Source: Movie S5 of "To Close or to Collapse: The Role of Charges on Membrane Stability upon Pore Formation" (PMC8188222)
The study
The authors make giant unilamellar vesicles (GUVs), cell-sized artificial lipid bilayers with no cell or protein inside, from neutral and negatively charged lipids. They apply electric pulses or detergent to them and follow the membrane under the microscope.

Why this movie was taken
It is part of a set testing whether fluorescent lipid probes are distributed differently at a pore edge than in intact membrane. The vesicle is made of the neutral lipid POPC, is labelled with 0.5 mol% NBD-PG (a fluorescent lipid that marks the membrane, shown here in greyscale) and is immobilised in 1 wt% agarose gel. A single DC pulse (4 kV/cm, 8 ms) is applied at about 1.1 s. Single-panel epifluorescence view, so out-of-focus light from the membrane also appears inside the outline. The printed clock runs from 0.000 to 10.406 s. Vesicle size is about 40 µm; no scale bar is visible in the frames checked.

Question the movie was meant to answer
How does the membrane respond to the pulse, and does the brightness of the dye along it change anywhere or stay even?

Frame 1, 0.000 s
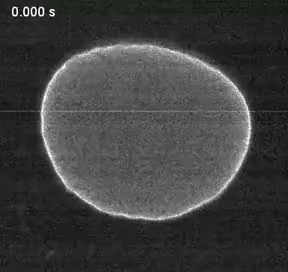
A single POPC bilayer, about 5 nm thick, closes on itself here to form a giant vesicle, with water inside and agarose gel around it. It has no cytoskeleton, proteins or repair machinery, so any response must come from lipid physics and the gel. The lipids diffuse freely within each leaflet, and the bilayer's oily core blocks ions, so the membrane behaves as a fluid capacitor. An applied field charges it most at the two poles facing the electrodes. For a vesicle this size, the coming pulse could nominally induce volts across the membrane, well above the roughly 1 V at which bilayers are known to break down into pores. At a pore's rim the lipids must curve sharply to shield their tails, and that costly edge normally pulls the hole shut. The test is whether NBD-PG, an anionic lipid among neutral ones, gathers at or avoids such an edge.

For now the vesicle is intact at this resolution: NBD-PG traces an unbroken contour with no large gap and no strong local enrichment. The faint unevenness along the gently wavy upper side probably reflects tilt or focus. The membrane is oval and slightly undulating rather than a taut sphere, suggesting spare area, confinement by the gel, or both.

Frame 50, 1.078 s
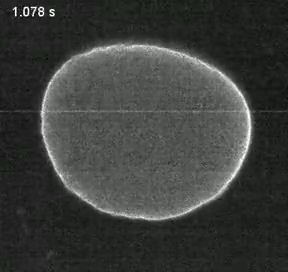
The vesicle holds steady through the second before the pulse: the NBD-PG contour stays closed, keeps its size and oval shape, and develops no gap or lasting bright spot, with only frame-to-frame flicker in intensity. No effect of the pulse is visible yet, so this interval serves as the baseline for dye brightness along an intact membrane.

The stillness itself is informative. A slack bilayer in free water usually shows thermal undulations that shift within a second, yet here the gentle waviness of the upper side and the small irregularities along the lower flank stay in roughly the same places. That favours confinement by the agarose over spare area alone, with the gel probably propping or pinning the membrane into a non-spherical outline, although undulations too small or fast for this imaging could persist. The gel may therefore also limit how the membrane can move or relax once the field breaches it.

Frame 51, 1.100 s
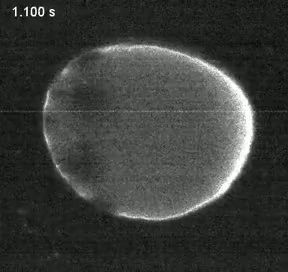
The pulse has breached the bilayer: within 22 ms NBD-PG loses its continuous contour at two places on the left-hand side, at the upper shoulder and lower flank. The lower break is clear and about 6 µm wide, assuming a 40 µm vesicle. The upper one keeps a faint trace, so it may be a pore or dye-depleted membrane. Dark patches inside the outline suggest openings above or below focus too. A thin, uneven strip remains between the breaks, as a cap over one pole.

The opposite pole becomes a crescent at least 75% brighter than before, although its outline hardly moves. Label shifts rather than disappears: the third of the image holding the cap loses nearly half its NBD-PG signal, the opposite third gains almost as much, and the total stays within a few percent. The breaks flanking one pole and the crescent on the other suggest that this is the field axis.

Diffusion would carry lipid only about 1 µm in this time, so transport was probably driven. If the crescent faces the anode, I estimate that the anionic dye could drift about 2 µm in 8 ms, brightening that pole by only some 20%. Membrane displaced from the pores and packed or folded there therefore seems the larger part, though brightness alone cannot prove it. The pore margins show no clear bright rim.

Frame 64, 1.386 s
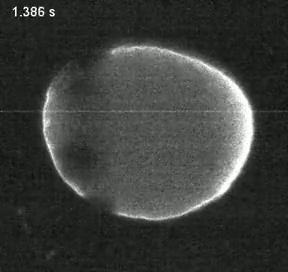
The openings keep developing after the field is gone, so the membrane is now moving under its own tension, edge energy and grip from the gel. The upper break widens: the left-hand strip loses its upper end, mostly in the first 130 ms, while the facing margin creeps back about 2 µm more steadily. These moving margins favour a true opening over dye depletion, although a faint trace remains. The lower break stays open with little change.

The dark interior patches now partly join into a band between the two breaks, probably pores merging and partly isolating the left-hand cap. If so, edge tension could shrink the cap's own rim and widen the gap instead of sealing it. The cap brightens as it shortens, consistent with membrane gathering or folding.

Neither break has a distinct NBD-PG-rich rim. The opposite bright crescent persists, but diffusion over only a few micrometres could not have erased it yet, so its cause remains unresolved.

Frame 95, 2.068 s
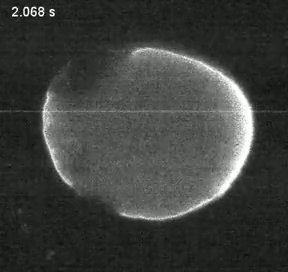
The ruptured membrane is rearranging its holes rather than simply sealing: some gaps close while others grow. The dark band linking the two breaks fills back in from its middle, and the last lower patch, present until about 1.96 s, is gone by 2.07 s. This membrane, above or below focus, has probably resealed as edge tension pulled the rims together, rejoining the cap to the main body. That weakens my earlier idea that the cap was becoming isolated.

At the contour, the far margin of the upper break retreats steadily by about 4 µm. The lower break widens too, mostly because the cap's lower end withdraws about 3 µm. Closing one part of a hole while opening another could lower total edge length, with gel contact slowing the flow; movement of the openings across the surface is also possible.

The moving margins still show no distinct NBD-PG-rich rim. The opposite bright crescent persists, so dye brightness remains uneven over the vesicle.

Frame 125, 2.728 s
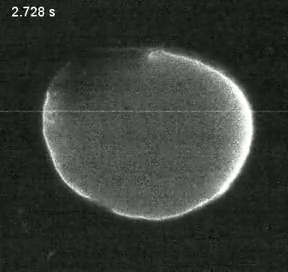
The lower opening is now closing by itself, as expected when edge tension pulls a rim inward. Its in-focus gap stays at 10 to 11 µm until about 2.2 s, narrows at roughly 9 µm/s until 2.6 s, then at over 20 µm/s to about 4 µm, with both margins advancing, mostly the cap's. Pores in free vesicles also shrink slowly while fluid leaks out and then shut fast [PMC9710609], because the pull of a curved rim strengthens as the hole gets smaller. A round hole sliding out of the focal plane would also seem to speed up. A faint trace still spans the gap, so sealing is not yet established.

The upper opening behaves oppositely in focus: its far margin retreats another 3 µm or so. The dark area inside the outline becomes shallower, however, so this hole is probably shifting or reshaping rather than simply growing. Faint signal persists along the old contour, perhaps membrane left on the gel or lying out of focus.

The retreating margin ends in a small inward hook with locally brighter NBD-PG, more suggestive of folded or tilted membrane than selective dye enrichment, since the lower rims show no comparable feature. The opposite crescent persists.

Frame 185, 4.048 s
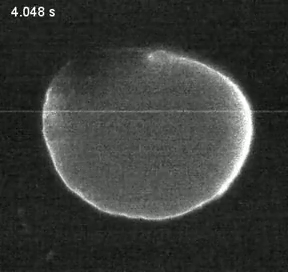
The lower opening has resealed, and abruptly: the last 4 µm or so of in-focus gap closes within about 45 ms, by 2.77 s, and the NBD-PG contour there stays unbroken afterwards. This fits edge tension pulling a small rim shut, although pores below optical resolution could remain. The new membrane first cuts straight across as a dent about 1 µm deep, then eases outward to the old line over the next second, so the gel does not hold this patch in its new place. The seam is some 10% brighter for a few tenths of a second, then matches its surroundings. Membrane gathered by the closing rim would do this, and no lasting dye enrichment or depletion remains.

The upper opening has stalled instead. Its far margin barely moves over 1.3 s, and the dark area beneath recedes only slightly. Macropores in free phosphatidylcholine vesicles usually last about 50 ms [PMC9710609], and agarose around a vesicle is expected to slow their closure [PMC4853705], so the gel probably pins this rim or slows its flow. The hook has become a blunter, more diffuse knot, and the membrane just behind it has shifted inward by under 1 µm, which again suggests folding rather than dye sorting.

The opposite crescent has begun to fade: its excess over the lower flank drops from about 85% to 75%.

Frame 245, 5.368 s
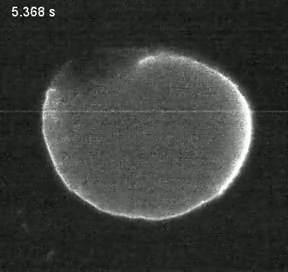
The upper opening has started to close again after its stall: its far margin creeps forward by about 2 µm in 1.3 s. It does not retrace the old contour. The margin bends inward, and the membrane behind it shifts inward by under 1 µm, while a faint trace stays where the outline used to be. The lit interior now ends along a nearly straight slope toward the cap, whose upper end grows a short inward tip. Edge tension is probably drawing the rim taut across the gap as membrane slips off the agarose; escape of inner fluid through the hole could allow this. The upper contour and cap blur between about 4.8 and 5.2 s and then sharpen, so some of this apparent motion could be membrane passing through focus.

The knot spreads into a smooth, tapering arc as the margin advances, supporting folded membrane over a lasting NBD-PG-rich edge.

The opposite crescent keeps fading, to roughly 60% above the lower flank. Lipid in POPC vesicles diffuses at about 9 µm²/s even in 1% agarose [PMC4853705], so I estimate that such a pattern should even out over about 7 to 20 s. The fading fits that, but slow unfolding of gathered membrane could look the same.

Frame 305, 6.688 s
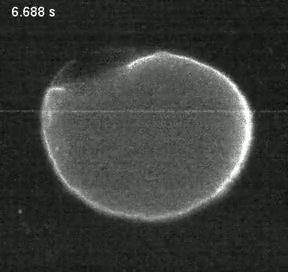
The upper opening keeps closing, now from both sides. The far margin and the cap's inward tip each advance about 2 µm, shrinking the in-focus gap from roughly 16 to 13 µm at a fairly steady pace. Edge tension is probably still pulling the rim inward against drag from the gel. The new membrane line cuts inside the old outline: the cap turns sharply at its shoulder, while the far side bends at a blunt peak and then runs nearly straight to the rim. Such corners suggest points where the agarose still holds the bilayer.

A thin arc outside the cap now stands out along the former contour, favouring membrane left on the gel over a mere blur. The focus is changing, however: from about 5.7 s the lower contour's blur nearly doubles while the upper line sharpens, which could contribute to this and to some apparent rim motion. A small bright spot appears just inside the cap at about 6.1 s, perhaps a lipid fragment or tiny vesicle brought into view by the same shift.

NBD-PG brightens the lengthening strips behind both margins rather than only their ends, so tilt or overlap explains this better than edge enrichment. The opposite crescent fades further, to about 55% above the lower flank.

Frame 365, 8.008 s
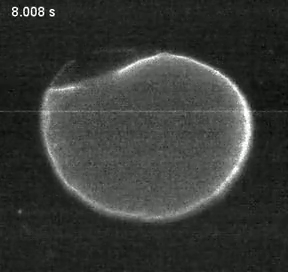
The upper opening is closing faster: its in-focus gap shrinks from about 13 to 7 or 8 µm, at roughly 3 µm/s in the first half of the interval and 5 to 6 µm/s in the second. The far margin advances about 2.5 µm and the cap's tip about 3.5 µm. This resembles the lower opening's late acceleration and fits edge tension, because a smaller, more curved rim pulls harder while less membrane remains to be dragged. A rim rising or sinking through focus could add to the apparent speed.

The margins now point toward each other along an inward-dipping line, joined by a faint haze, probably out-of-focus membrane closing in. With the hole open, little internal pressure can push this patch outward. The dim arc beyond the cap stays fixed as the margins move, strengthening the case for membrane left on the gel.

NBD-PG remains bright along both advancing strips, with no distinct bead at either tip, so edge enrichment still lacks support. The opposite crescent is still fading, to just under 50% above the lower flank, and its bright arc is shortening.

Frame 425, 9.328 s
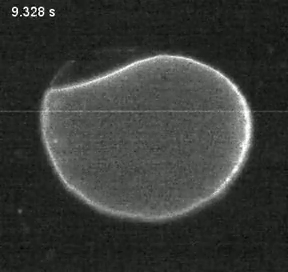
The upper opening has sealed too, about 7.7 s after the pulse, restoring an unbroken NBD-PG contour. Closure accelerates again: the gap narrows to about 5 µm by 8.45 s, becomes a short, dim stretch of about 3 µm by 8.67 s, and is gone by 8.8 s. This late rush, as at the lower opening, fits edge tension acting on a shrinking rim, although submicron pores could remain.

The new contour stays dented inside the old outline by up to about 6 µm, with the dim arc still outside it. The vesicle's visible section is about 11% smaller than before the pulse, although the focus has shifted. The vesicle has probably lost inner fluid and some membrane to the gel, leaving little pressure to reinflate it. The sharp upper peak rounds off around closure, so the rim's pull probably helped maintain that corner, not gel pinning alone; the cap's shoulder stays sharp.

The bright strips merge into an even line with no NBD-PG patch at the seam, again giving no sign of edge sorting. The small bright spot inside the cap has crept about 2 µm along it since about 6.1 s. The opposite crescent is down to about 45% above the lower flank, fading more slowly now.

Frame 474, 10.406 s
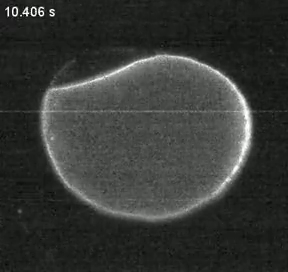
The vesicle has settled into a resealed but misshapen state. The NBD-PG contour stays unbroken and both former openings remain shut, now about 1.6 s after the second closed. The inward dent flattens by only about 0.2 µm. The lower flank looks slightly smoother, but it is out of focus, so little can be read from that. The lower seam's shallow dent relaxed within about a second of closing, whereas this deeper one does not. With the pores shut, water crosses the bilayer too slowly to reinflate the vesicle in seconds, while the gel probably still holds the sharp shoulder. The dim arc stays fixed outside, consistent with membrane left on the agarose.

The small bright spot drifts about 1 µm or less along the cap, fading and returning, so it may be a fragment or tiny vesicle moving through focus.

Neither seam carries an NBD-PG patch, and no moving rim showed a distinct one, so this movie gives no sign of edge sorting at optical resolution. The dye is not even overall, however: the opposite crescent outlasts both pores. It is still about 40% brighter than the lower flank, half the excess it had after the pulse, and covers a shorter arc. Displaced membrane remains the likelier main cause, with electric-field drift of the dye a possible contributor.

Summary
A POPC bilayer is a fluid sheet that the field charges like a capacitor. Above roughly 1 V it breaks into pores, and the costly rim of each pore then pulls it shut. This vesicle kept a closed, slightly wavy oval in agarose until 1.078 s. By 1.100 s, NBD-PG had lost its continuous contour at two places flanking one cap, while the opposite pole became a bright crescent. The cap side lost nearly half its signal and the crescent side gained almost as much, so label moved across the vesicle rather than vanishing. The openings reshaped after the pulse: the dark band linking them filled in by 2.07 s, yet both in-focus gaps widened. The lower gap snapped shut by 2.77 s, and its shallow dent relaxed within about a second. The upper gap stalled from about 3 to 4 s, crept shut from both sides, then accelerated and sealed by 8.8 s. The late accelerations fit rim tension, and the stall probably reflects drag or pinning by the gel. By 10.406 s the vesicle was closed but dented, probably after losing fluid, with a dim arc of probable membrane left outside it.

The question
The membrane's response is clear: large openings form within 22 ms and close over about 8 s. The dye answer has two parts. No moving rim carried a distinct NBD-PG bead or dark band (1.386, 6.688 s), and neither seam kept a patch (4.048, 10.406 s). The bright knot at 4.048 s spread into an arc as the margin advanced, which favours folding. So the movie gives no sign of edge sorting, but a nanometre-scale rim blurred by epifluorescence could hide a modest one. Brightness was not even over the whole vesicle: the crescent opposite the openings starts about 80 to 90% brighter than the lower flank (a lower limit, as its brightest parts are clipped) and fades to about 40% by 10.406 s.

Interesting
1. The crescent appears within 22 ms. I estimate that drift in 8 ms could brighten that pole by only some 20%, so displaced membrane is probably the larger cause (moderate confidence). Its fading over about 10 s fits lipid diffusion at the 9 µm²/s measured for POPC vesicles in agarose [PMC4853705], but it also narrows, which simple spreading would not do; unfolding membrane or the focus shift could. Reversing polarity and adding a neutral dye would separate the causes: only dye drift should switch sides and spare the neutral probe.

2. The openings last about 1.7 and 7.7 s, against about 50 ms for typical macropores in free phosphatidylcholine vesicles [PMC9710609]. Gel drag or pinning is likely (moderate confidence), since pores of vesicles in agarose do reseal but are expected to do so more slowly [PMC4853705]; hole size also matters. Varying the agarose concentration and imaging in three dimensions would test this.

3. The upper opening reseals up to 6 µm inside the old outline, leaving a fixed arc, whereas the lower one returns to its old line. The vesicle may shed membrane onto agarose and lose volume (moderate confidence for the arc, lower for volume). The focus shifts after about 5.7 s, so confocal stacks with labelled agarose and an encapsulated dye would be needed to measure both losses.

